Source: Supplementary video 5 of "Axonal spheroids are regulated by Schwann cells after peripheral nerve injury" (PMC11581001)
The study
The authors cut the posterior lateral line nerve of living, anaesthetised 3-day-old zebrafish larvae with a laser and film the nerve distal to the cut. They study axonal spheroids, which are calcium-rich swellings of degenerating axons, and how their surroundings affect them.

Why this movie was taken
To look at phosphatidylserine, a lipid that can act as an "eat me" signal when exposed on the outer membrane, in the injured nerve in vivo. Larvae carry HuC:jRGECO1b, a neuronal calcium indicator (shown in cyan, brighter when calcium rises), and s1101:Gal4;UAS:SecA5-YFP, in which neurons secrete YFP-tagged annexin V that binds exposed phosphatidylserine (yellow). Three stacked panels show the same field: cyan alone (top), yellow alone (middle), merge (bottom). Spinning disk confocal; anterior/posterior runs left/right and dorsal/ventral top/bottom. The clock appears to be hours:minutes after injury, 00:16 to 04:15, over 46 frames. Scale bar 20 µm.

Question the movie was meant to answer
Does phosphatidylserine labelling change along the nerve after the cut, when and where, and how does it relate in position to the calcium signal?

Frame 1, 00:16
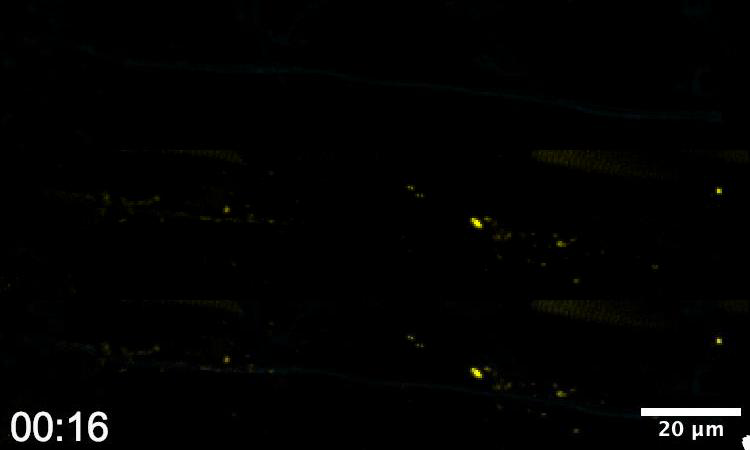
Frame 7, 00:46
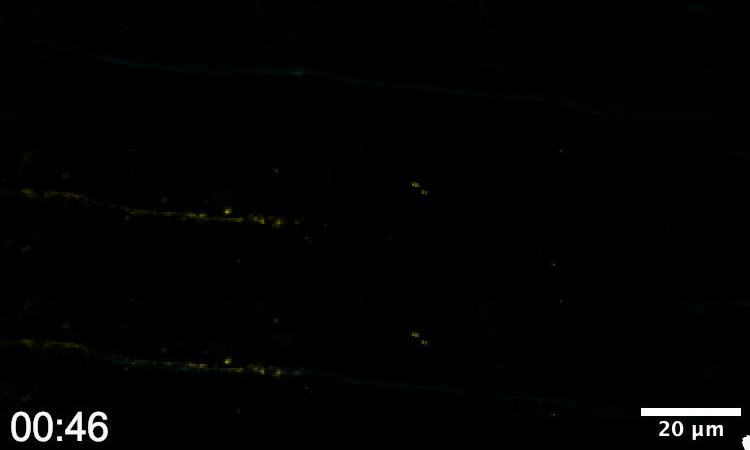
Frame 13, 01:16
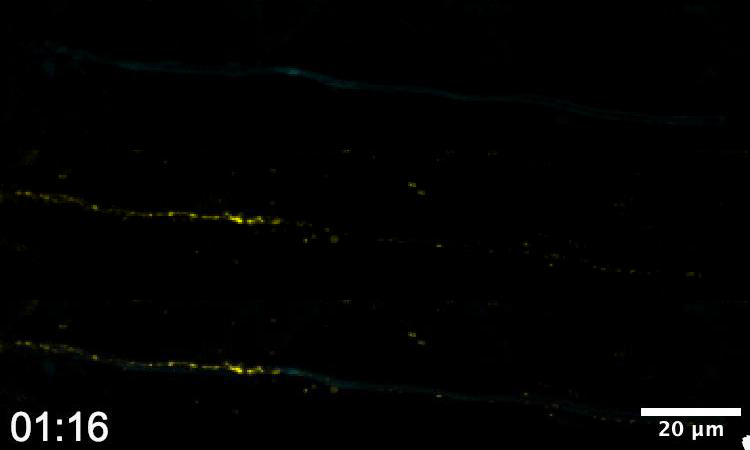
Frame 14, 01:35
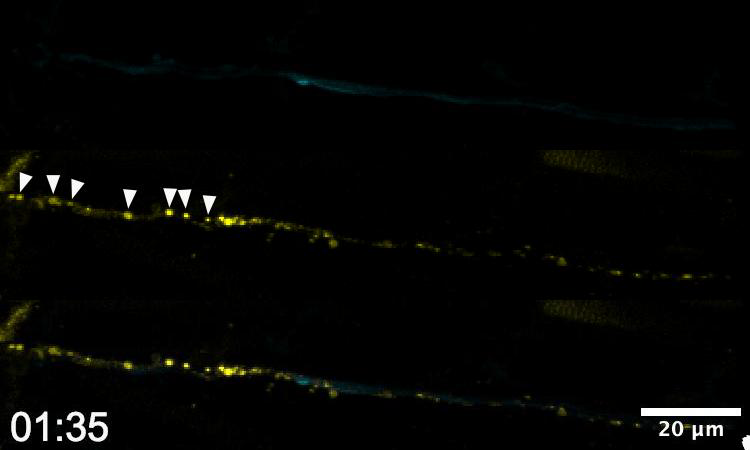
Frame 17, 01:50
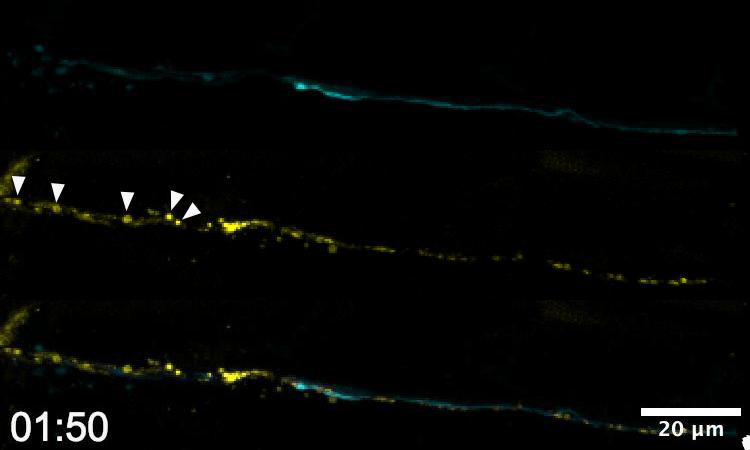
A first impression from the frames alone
Early phosphatidylserine label stops for almost an hour at a fixed border, next to the calcium hotspot that later heads the first axon to surge. Seen: annexin V brightens on the anterior stretch up to 01:16, but its posterior limit barely moves. A slightly brighter jRGECO1b spot stays just behind that limit from about 00:31. At 01:35-01:50 the first strongly calcium-loaded line begins abruptly with a bright tip at the same place, so the spot foreshadows that axon's anterior end by more than an hour. Later axons also have blunt, swollen or hooked anterior ends inside the field (about 68, 23 and 53 µm). Known: severed axon ends can die back acutely and reseal before the delayed fragmentation. Inference: the early label may mark membrane left by acute die-back, and the hotspot a resealed stump tip. Early exposure would then be local injury damage, distinct from the later programmed phase. A dim jRGECO1b line does run through the labelled stretch, so some axons were still present there.

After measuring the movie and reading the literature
Early eat-me label stops at calcium-bright spot
In one cut zebrafish nerve, an "eat me" lipid label brightened for about 50 minutes on a stretch whose main part ended 1-3 micrometres short of a small calcium-bright spot; the spot had first slid away from the head, and the first axon to fill with calcium later began there.

First, what cannot be tested: whose membrane carries the early label, and why. That needs single-axon labelling, the cut in view and a second annexin movie; none is available. The finding is one spot on one nerve, matching 1 of 4 surge ends.

After a nerve is cut, the detached axons stay intact for a while, then flood with calcium and fragment. The reader noticed that, well before this, annexin V (a reporter of the eat-me lipid phosphatidylserine) stopped beside a small calcium-bright spot that later headed the first axon to surge.

The pixels bear this out. From 00:26 to 01:16 the main annexin stretch ended at about 57 µm while its posterior part brightened strongly (7.7-fold from 00:16). The spot, the strongest calcium peak on the nerve, sat at 58-59 µm. At 01:35-01:50 the first bright axon began at 59 µm.

The reader missed that the spot moved first. It slid from 55 to 58 µm between 00:21 and 00:31 while two landmarks outside the nerve moved 0.1-0.3 µm; then it stalled. A retracting cut end would do that; a fixed anatomical feature would not.

Several measurements speak against the neat version. The border shifts by several micrometres with threshold, and annexin overlapped the spot in frames 3, 5 and 7. The sharp fall is partly a gap at the spot: puncta resume behind it at about a third of the level and reach 67 µm. Spot and border positions do not correlate. The calcium baseline shows no missing axon anterior to the spot, dim axons cross the labelled stretch, and the label brightens long after the tip stalls. Early weak maxima near two later surge ends are no better than chance could give. The border's end cannot be timed, because a 19-minute gap coincides with a brightness and focus change.

My reading is acute local die-back followed by ordinary delayed degeneration: stump tip 0.6, label mainly on its remnants 0.35. Resealing is untested.

The passages and figures read in the source paper report beaded annexin and its rare coincidence with calcium, not this border; Supplements 11-13 were not opened. Early phosphatidylserine at a laser cut is known in worms, segmental calcium-independent exposure in culture, and acute perilesional degeneration in rat optic nerve. What is left as new is their juxtaposition in one fish.

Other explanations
(a) Exposure on axons still continuous across the border, from local membrane damage near the cut. For: dim calcium line runs through the stretch; no baseline step; puncta continue past the spot. Against: main label stops beside a spot that had moved. 0.3. (b) Phagocyte or Schwann cell territory holding labelled debris. For: label lies about 0.8 µm dorsal to the calcium line anteriorly, with rounded puncta; glia unlabelled. Against: narrow linear label, no cell outline. 0.15. (c) Leading edge of an anterior-to-posterior wave of ordinary delayed degeneration. For: weak posterior label grows from about 00:46-01:16. Against: main border stands for 50 min; fragmentation is reported to run retrogradely in this nerve. 0.1. (d) Fixed anatomical bend or branch. Against: the spot moved relative to landmarks; the stalling position could still be anatomical. 0.05. (e) Artefact of focus, scaling, threshold or reporter supply. For: border position varies by several µm with threshold; limited secreted annexin is the authors' own caveat. Against: calcium line is in focus through the border, and brightening precedes the acquisition change. 0.05.

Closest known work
Nearest: PMC6079064 (opened, keyword passages): laser-cut C. elegans axons; a phosphatidylserine sensor gathers between proximal and distal segments at 10 min and begins to diffuse by 2 h. Same: early local exposure at a laser cut. Different: brief injury-site cloud, regeneration focus, no calcium tip. PMC6214901 (opened): cultured mouse sensory axons; label on distal axons from 2 h after cutting, exposure confined to a treated axon segment after NGF loss or vincristine, and independent of calcium influx. Same: segmental exposure separable from calcium. Different: in vitro, later. PMC5109185 (opened): acute axonal degeneration on both sides of rat optic nerve crush, up to 500 µm within hours. Same: acute local phase apart from Wallerian degeneration. Different: no phosphatidylserine. PMC3780720 (opened): same zebrafish nerve, retrograde fragmentation, no annexin. PMC7382949 (opened): severed lateral line segments do not fuse with regrowing axons in 0 of 7 Sarm1 mutants; not a test of stump sealing. PMC7508847, PMC8448818: search abstracts only. Left as new: the position of the early label's end beside a moving, then stalled, calcium spot where the first surge later begins, in one fish.

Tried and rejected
Fixed landmark and whole-field drift rejected as the source of the spot's early movement. Correlation of spot and border positions tested and not found (rho 0.08). A step in calcium baseline showing one axon fewer anterior to the spot was sought and not found. Weak early maxima as forerunners of the 68 and 23 µm surge ends: not better than chance could give. Timing of the border's end at 01:35 rejected because of the gap and brightness change. A landmark search in a check was misplaced and redone in a check. The panel-versus-merge correlation was uninformative. The anterior end of the dim calcium line could not be tracked.

